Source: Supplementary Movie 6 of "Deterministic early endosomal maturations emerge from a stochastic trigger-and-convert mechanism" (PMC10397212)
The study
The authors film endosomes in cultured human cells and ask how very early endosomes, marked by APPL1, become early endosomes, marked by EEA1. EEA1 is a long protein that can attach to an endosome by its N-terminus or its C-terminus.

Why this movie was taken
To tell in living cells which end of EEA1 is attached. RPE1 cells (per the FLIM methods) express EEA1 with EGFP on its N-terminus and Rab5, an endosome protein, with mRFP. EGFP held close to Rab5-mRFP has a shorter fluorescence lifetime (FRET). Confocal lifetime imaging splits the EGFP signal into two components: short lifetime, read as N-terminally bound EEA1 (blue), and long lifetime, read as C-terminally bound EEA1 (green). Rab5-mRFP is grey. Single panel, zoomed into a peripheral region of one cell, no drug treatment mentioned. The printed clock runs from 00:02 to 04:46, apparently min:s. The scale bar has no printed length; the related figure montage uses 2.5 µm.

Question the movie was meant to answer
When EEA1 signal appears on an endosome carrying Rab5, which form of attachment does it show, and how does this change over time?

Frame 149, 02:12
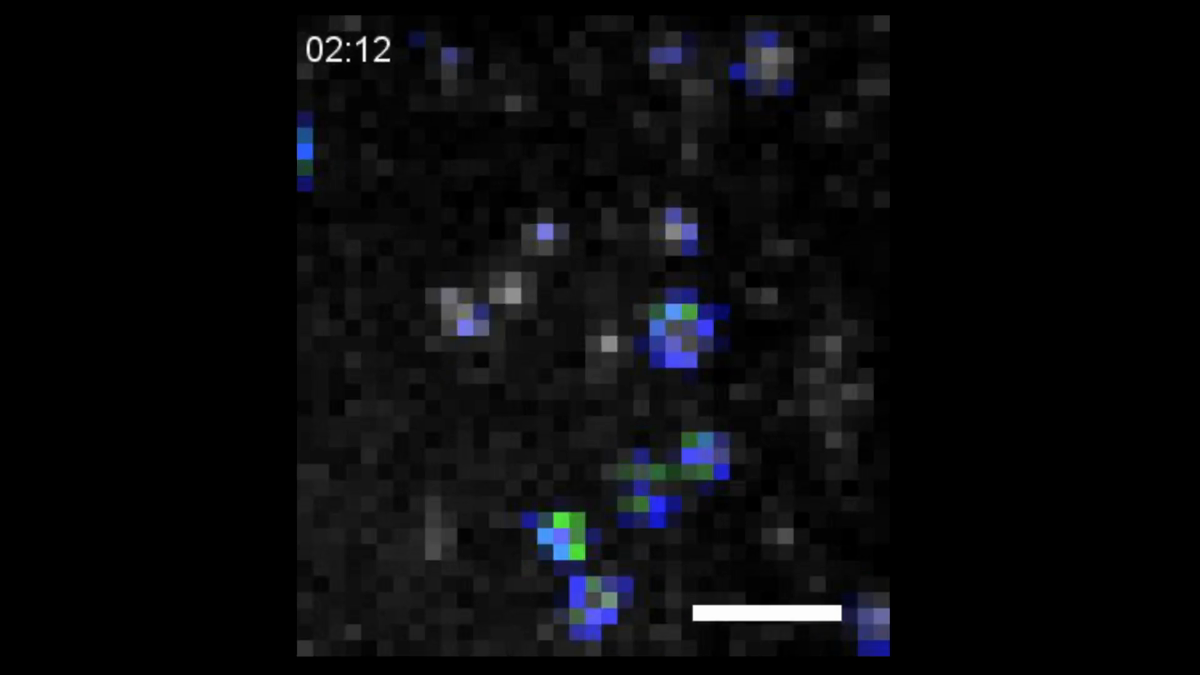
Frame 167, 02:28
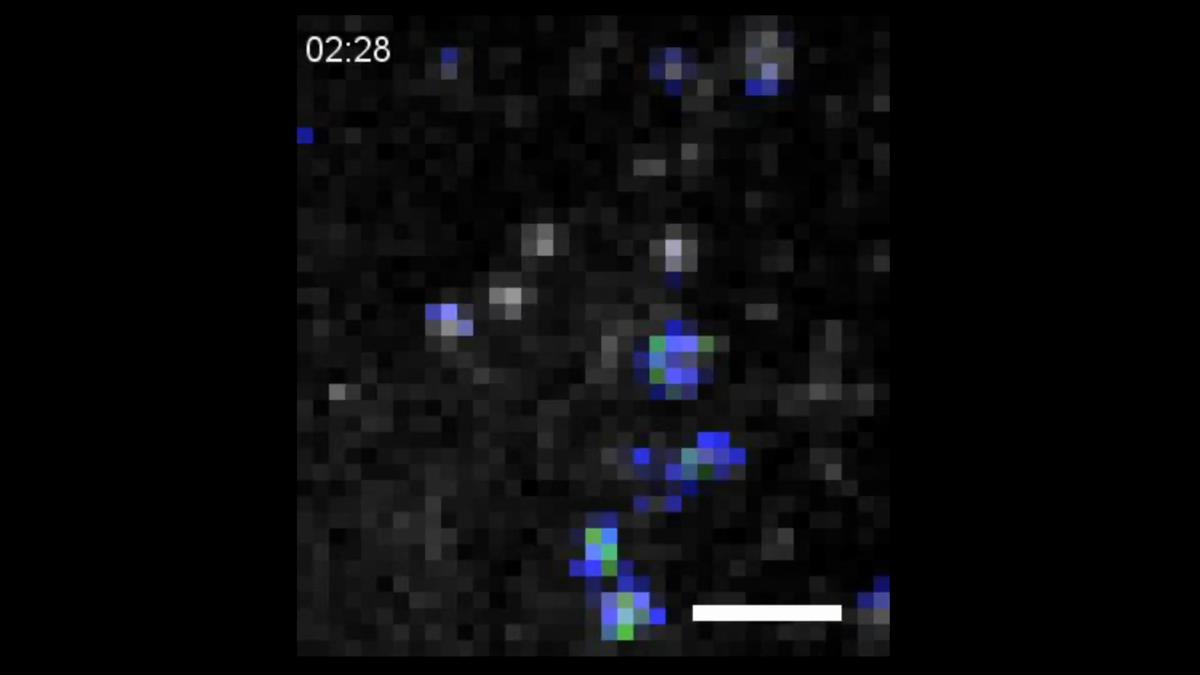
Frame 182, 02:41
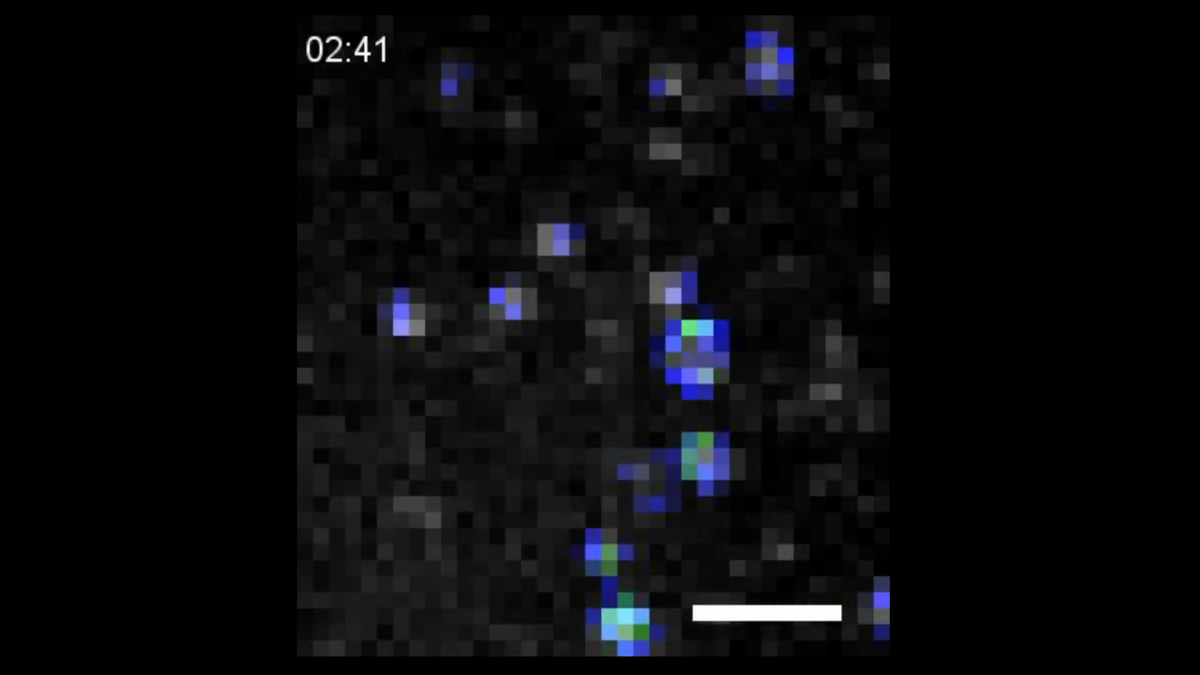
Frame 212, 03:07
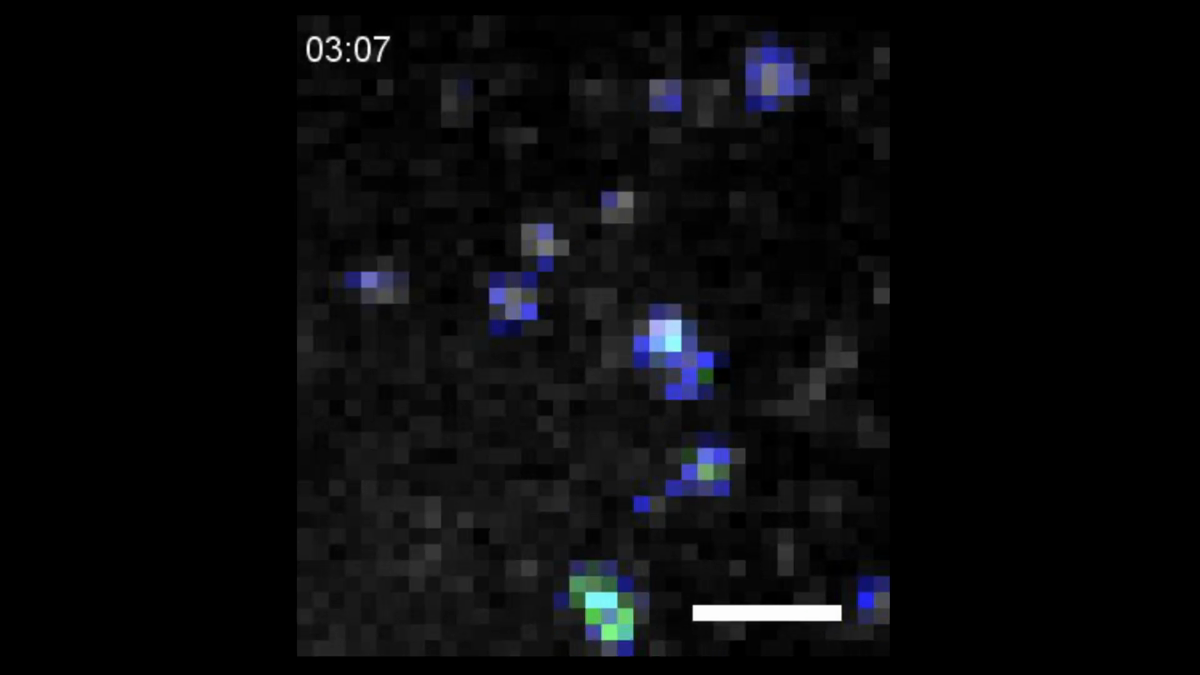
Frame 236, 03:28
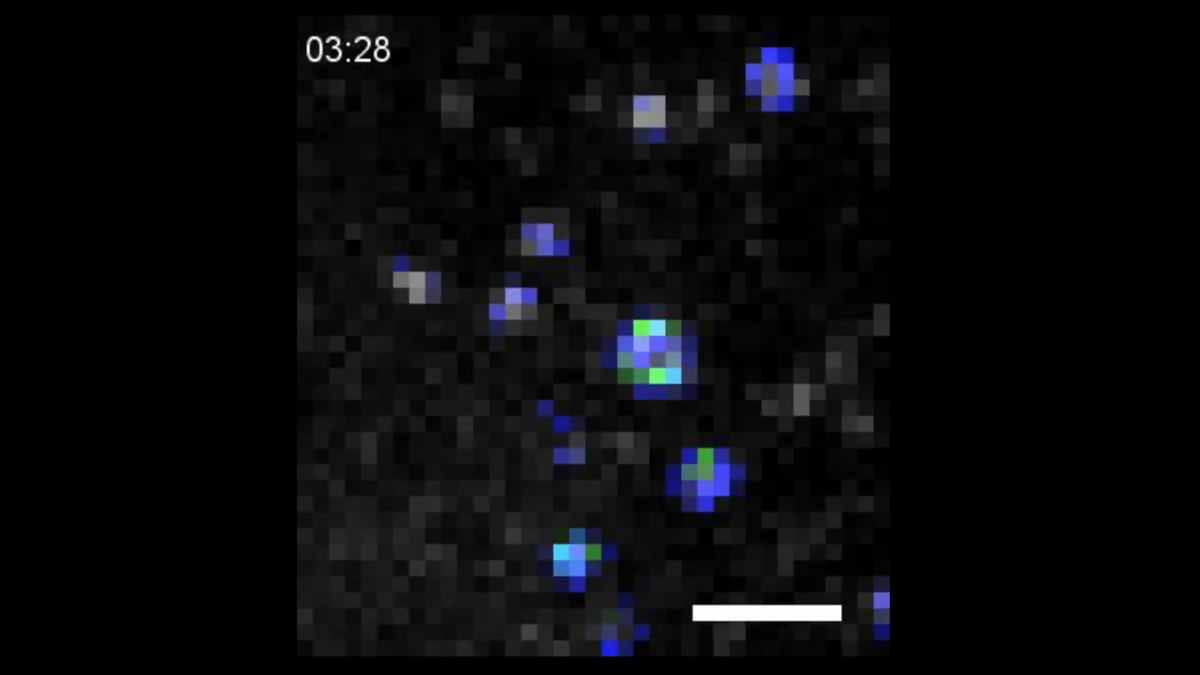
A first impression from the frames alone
Both steps on the best-case punctum follow approaches by an EEA1-bearing neighbour. Seen: the lower left punctum carries steady Rab5 with almost no EEA1 for about 2.5 min. The leftmost punctum, which carries N-terminal EEA1, lies within a few pixels of it around 02:04-02:20, and lasting N-terminal capture starts at about 02:30. The leftmost punctum moves away, then returns at about 03:38-03:51 until the two nearly touch. The C-terminal trace appears and persists over that same interval, and by 04:40 C-terminal EEA1 is about two-fifths of the coat. The upper neighbour has similar Rab5 and no such second close approach; it only binds and loses N-terminal EEA1. Inference: encounters may trigger each step by delivering EEA1, active Rab5 machinery or lipid kinase, rather than each endosome running its own clock. The leftmost punctum shows no clear C-terminal EEA1, so simple transfer of C-terminally bound molecules is unlikely. This is one endosome in a crowded region, so chance is a serious rival.

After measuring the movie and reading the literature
Only the first step follows a neighbour's visit
In one filmed endosome, the tether protein EEA1 appears just as a tether-carrying neighbour ends a half-minute stay nearby, as the authors already show, but the second change begins before that neighbour has come fully back, so a repeat visit is not shown to trigger it.

What could not be tested comes first. Only one endosome in one movie shows both steps, so no contact-frequency test is possible for the second. For the first, an automatic search found only two endosomes with clean N-terminal onset: one had a close EEA1-bearing neighbour (3.2 pixels), the other did not (6.4). Among 371 onset-free windows, 36 had a neighbour within 4.2 pixels. Causation is therefore untested.

Very early endosomes carry Rab5 but little EEA1. The authors propose that contact with an EEA1-bearing endosome seeds N-terminal EEA1, after which lipid conversion allows C-terminal attachment. The first reader suggested that both steps follow visits by one neighbour.

The first step is as described. The target L holds steady Rab5 and almost no EEA1 until ~02:31. The neighbour M, carrying N-terminal EEA1, sits 3.3-4.1 pixels away for about 27 s; L becomes lastingly positive in the last image before M leaves. This is endosome 'a' of Fig. 3a, published as collision-conversion.

The second step is not. N-terminal signal on L steps up at ~03:36 and C-terminal signal first appears at ~03:38, while M is 6.0 and 5.3 pixels away and 13 s from its closest approach. The signal is not on M's side and grows most after M leaves. Three measurements weaken this: with the strictest threshold lasting C-terminal signal comes after the closest approach; M's own N-terminal signal rises at about the same time; and 3 of 27 later N-terminal values fall back into the earlier range.

The reader's control is poor. The upper neighbour U was as near to L as M for over two minutes, and took up N-terminal EEA1 itself with M at least 7 pixels away. M was a recent gainer without clear C-terminal signal, unlike the mature partner in the authors' model.

Gaps at the first step are 1.6-2 um with Fig. 3a's bar, or about half that if the movie bar is 2.5 um. The authors count surface gaps under 200 nm as collisions. An unseen partner out of plane remains possible.

The C-terminal signal is not simple brightness: at equal N-terminal signal L shows 93-873 units after the step, 10-17 before, and M and U at most 31.

Best reading: a published encounter-then-capture event, then delayed maturation within L. The authors' simulation already shows abrupt C-terminal onset long after one collision (Fig. 5e), and speeding by repeat collisions (Fig. 5g). An N-terminal step just before C-terminal onset is seen once, and an equal step on M brought none.

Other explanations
A. Return of M triggers CT (first reader). For: M was moving in (8.5 to 5.3 px) as NT stepped up and CT appeared, then stayed near ~30 s; weak NT bridging pixels at 03:48-04:06; at the highest threshold, lasting CT follows closest approach. Against: first CT precedes it, large gap, CT not facing M, M loses no NT. About 12%.

B. Unseen partner above or below the plane at ~03:36. For: NT rises by 501 in one image. Against: small Rab5 rise, no visible partner. About 15%; not excluded.

C. Chance proximity in a crowded field. For: 9% of pairs shifted together (54 windows) meet both distances, before allowing for choosing the case afterwards. About 40% for step 1.

D. Region-wide NT uptake or focus change. For: M (~02:00), L (~02:31), U (~02:48) gain NT in sequence; median NT on other Rab5 peaks rises from ~14 to ~409; M's NT also rises near step 2. Against: the median depends on which puncta are in view; no shared CT change. About 30% as contributor.

E. CT from lifetime-splitting or brightness. Against: matched-brightness test. For: display scaling and photon counts are unknown. About 10%.

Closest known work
PMC10397212 (opened, source). Same: the endosome itself, encounter then NT then CT, simulated repeat collisions, simulated delayed CT onset. Differs: CT onset is not aligned to a return visit, and the model's partner is a mature EEA1 endosome, whereas M shows no clear CT. Left as new: only that, in 1 endosome, CT first appears one image after an NT step.
PMC9359993 (opened). Same: Rab5 vesicles kiss-and-run with sorting endosomes; repeated contacts suggested to transfer cargo. Differs: FERARI and cargo, not EEA1 orientation.
PMC7889693 (listed by search, a check, not opened): calcium-APPL1-dynein in EGFR trafficking.
Five searches found no paper linking C-terminal EEA1 onset to a second encounter.

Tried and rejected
- Repeated frames: used one image per triplet.
- CT as a brightness threshold: rejected at matched NT.
- CT on the side facing M: rejected.
- Loss from M at either step: not seen.
- Visible fusion at step 2: not seen; Rab5 up ~10%.
- NT step as unique cause of CT: weakened by M's equal step without CT.
- All-puncta onset test: 2 endosomes only, inconclusive; it missed M and U.
- Dim punctum 4-5 px from a large EEA1-bright endosome, almost no NT: little weight, since its tracked position was nearly fixed.

